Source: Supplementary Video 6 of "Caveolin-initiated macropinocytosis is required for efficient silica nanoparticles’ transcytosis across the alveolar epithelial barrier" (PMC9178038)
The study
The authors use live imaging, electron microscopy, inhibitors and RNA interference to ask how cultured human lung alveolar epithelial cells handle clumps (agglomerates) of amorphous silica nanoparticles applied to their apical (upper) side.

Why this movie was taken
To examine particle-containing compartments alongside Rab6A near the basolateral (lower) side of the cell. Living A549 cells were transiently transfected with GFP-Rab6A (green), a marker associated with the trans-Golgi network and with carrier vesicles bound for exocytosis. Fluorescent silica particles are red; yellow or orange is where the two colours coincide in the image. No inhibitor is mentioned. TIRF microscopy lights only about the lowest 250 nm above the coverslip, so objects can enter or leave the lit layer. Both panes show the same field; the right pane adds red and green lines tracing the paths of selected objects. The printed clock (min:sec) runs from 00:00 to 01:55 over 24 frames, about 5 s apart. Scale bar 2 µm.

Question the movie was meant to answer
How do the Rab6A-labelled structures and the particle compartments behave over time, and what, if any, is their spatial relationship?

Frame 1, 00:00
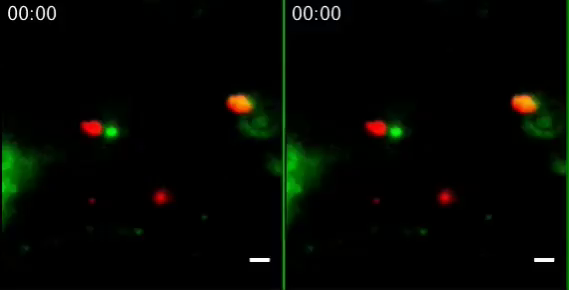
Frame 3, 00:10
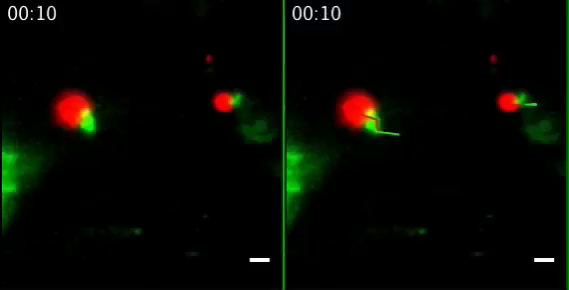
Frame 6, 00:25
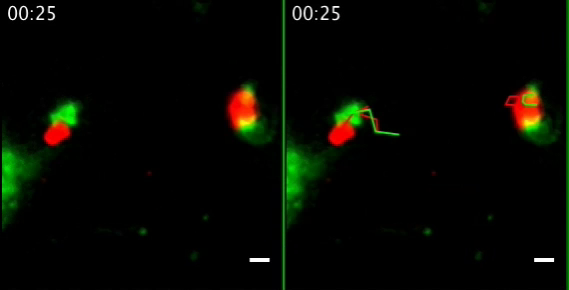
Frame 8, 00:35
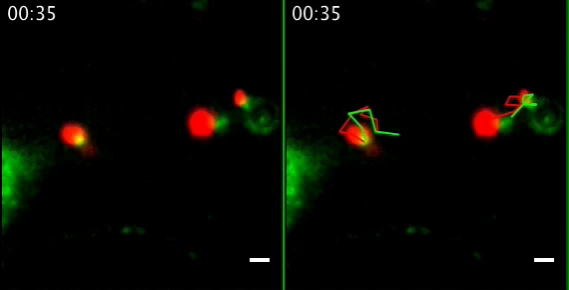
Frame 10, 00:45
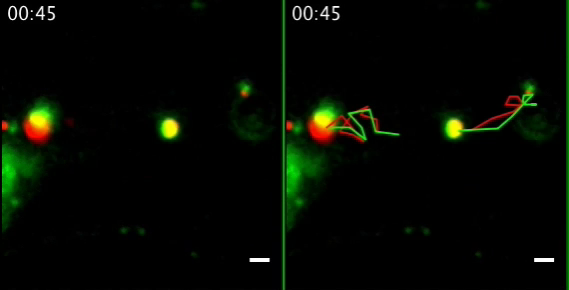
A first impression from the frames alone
Mobile objects wander as far as freely diffusing particles could, so their location inside cytoplasm needs proof. Seen: objects about 1-3 µm across make irregular steps up to about 3 µm in 5 s, reverse, appear to tumble and enter or leave the lit layer, while the ring and small lower puncta stay put. Established: Stokes-Einstein gives a 1 µm sphere in warm water an unhindered two-dimensional rms step of roughly 3-4 µm in 5 s, less near a wall; crowded cytoplasm usually restrains objects this size far more. Inference: unbound motion in fluid could produce these steps without motors. The objects could be in a large fluid-filled vacuole, in medium beneath or beside the cell, or extracellular bodies or debris carrying both labels, conceivably already released. Motor or actomyosin-driven movement inside the cell remains plausible. The cell outline is not shown, so inside and outside cannot be told apart. The lower motion of smaller structures in the blebbistatin companion does not settle this, because those may simply be different, attached objects.

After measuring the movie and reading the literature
Silica 'pairs' move like loose double-coloured bodies
In this one movie two silica-bearing bodies jump about as far as loose bodies in fluid near glass could, and their green Rab6A partners lean, on balance, toward where the red clump was a few seconds earlier, so neither their place inside the cell nor the reality of the side-by-side pairing is established by the movie.

Untested first. No file offers simultaneous colours, bead registration, a cell outline or energy depletion, so the place of these bodies and the cause of their motion remain open.

What is seen. Two author-traced silica-bearing bodies (2 of 2, one movie) wander while ring and puncta stay put. They step 1.45 and 1.44 µm rms per 5 s, up to 3.1 µm, and reverse. Water would allow 2.1-2.6 µm for 2-3 µm spheres, or about 1.3-1.6 µm with an assumed 40% mobility near glass. One body's squared displacement is linear to 20 s; the other slows midway. The reader's observation stands, and unbound motion suffices. It is not shown: Rank-5-ringed compartments in S3, apparently enclosed, also follow irregular tracks several µm across, so active motion inside the cell remains a serious rival. Conversely, most particles that the authors call extracellular in S5 barely move. Mobility therefore does not sort inside from outside.

An added clue. The paper reads green-red separation as two tethered globes rotating, yet the colours were taken one after the other. The green offset points to red's previous position (slope 0.38, CI 0.22-0.55), not its next (-0.03), over 35 pair-frames, stable to leave-one-out and to removal of ambiguous frames. Simulation of one body seen 2 s apart fits four statistics; a dragged partner fits only the slopes; a tumbling pair fits poorly. A rightward green shift of about 0.45 µm in 3 of 3 tracks, also seen in the blebbistatin movie, suggests misregistration.

What went against it. By simple counts the bias is modest: 23 of 35 offsets project more on the past (p=0.045), and only 20 of 35 are nearer the past position (p=0.25). It is carried by large steps (15 of 19), not small ones (8 of 16). Automated matching is clear only at a high threshold. The stated 100 ms exposures predict a far smaller effect unless switching took seconds. S4 shows no such arrow and has distinct granules, so the paper's TGN association does not rest on S6. Red-only bodies exclude general bleed-through.

Placing it. Non-simultaneous imaging is a known hazard (PMC3984138); what is new is this case and the past/future test. Myosin-driven motion of large particles is known in amoebae. The fair conclusion is narrow: S6 alone does not establish intracellular, tethered, motor-driven cotransport. Swapping the channel order should flip the lag if it is an artefact.

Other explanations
A. Authors: two tethered globes that rotate and translate, driven by myosin II. For: S4 shows separate granules beside particles; the blebbistatin movie is still. Against: a freely tumbling dumbbell is time-symmetric; the regression is not. The blebbistatin field holds other, smaller, near-static objects. About 0.2.
B. A real Rab6A granule dragged behind the particle. For: gives the same slopes with no acquisition delay. Against: predicts step ratio 0.80 and increment correlation 0.40; observed 1.15 and -0.07. Simple persistent pushing predicts a negative future slope; it is about 0. About 0.2.
C. Active, random actomyosin motion inside the cell mimicking diffusion. Not excluded at 5 s sampling; strengthened by the S3 tracks and by PMC5155589. About 0.4 as the cause of the motion; compatible with the delay artefact.
D. Extracellular fluid versus a large vacuole: cannot be separated without an outline; the black background is display-clipped.
E. Drift, stage motion, bulk flow: disfavoured (static landmarks; correlation 0.20).
F. Particle bleed-through into green: not general (red-only bodies, frames 12-13 at (219,140) and (229,144)); possible for some.

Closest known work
Nearest: PMC3984138 (passages opened). Same: non-simultaneous imaging and channel shift corrupt association of moving vesicles. Left as new: only its application to this silica/Rab6A movie and the past/future test, in one movie.
PMC9178038 (source, opened): same data, opposite reading.
PMC2737638 (opened): 100 nm beads in fibroblast cytoplasm, viscosity about 2.4 Pa s, little blebbistatin effect. Same: cytoplasmic restraint. Differs: small injected beads, not vesicles.
PMC5155589 (opened): particles up to several µm move superdiffusively in Acanthamoeba through myosin II; a counter-example in another cell.
PMC6768543 (keyword search of the text): predecessor silica study; only an abbreviations passage was returned.
PMC7710357 (abstract only): Rab6 vesicles carried by kinesins.

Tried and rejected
Stage drift and repeated frames (rejected). Bulk flow (weak, 0.20). General crosstalk (rejected by red-only bodies). Dumbbell, follower and 0.2 s delay models (simulated, fit worse). Came out weak or against: nearest-position count 20 of 35, automated matching at low thresholds, right body 8 of 14, third body. No valid positive control for the time arrow in another movie: S4 shows none and S7 is static; only simulations show that the test detects a delay.

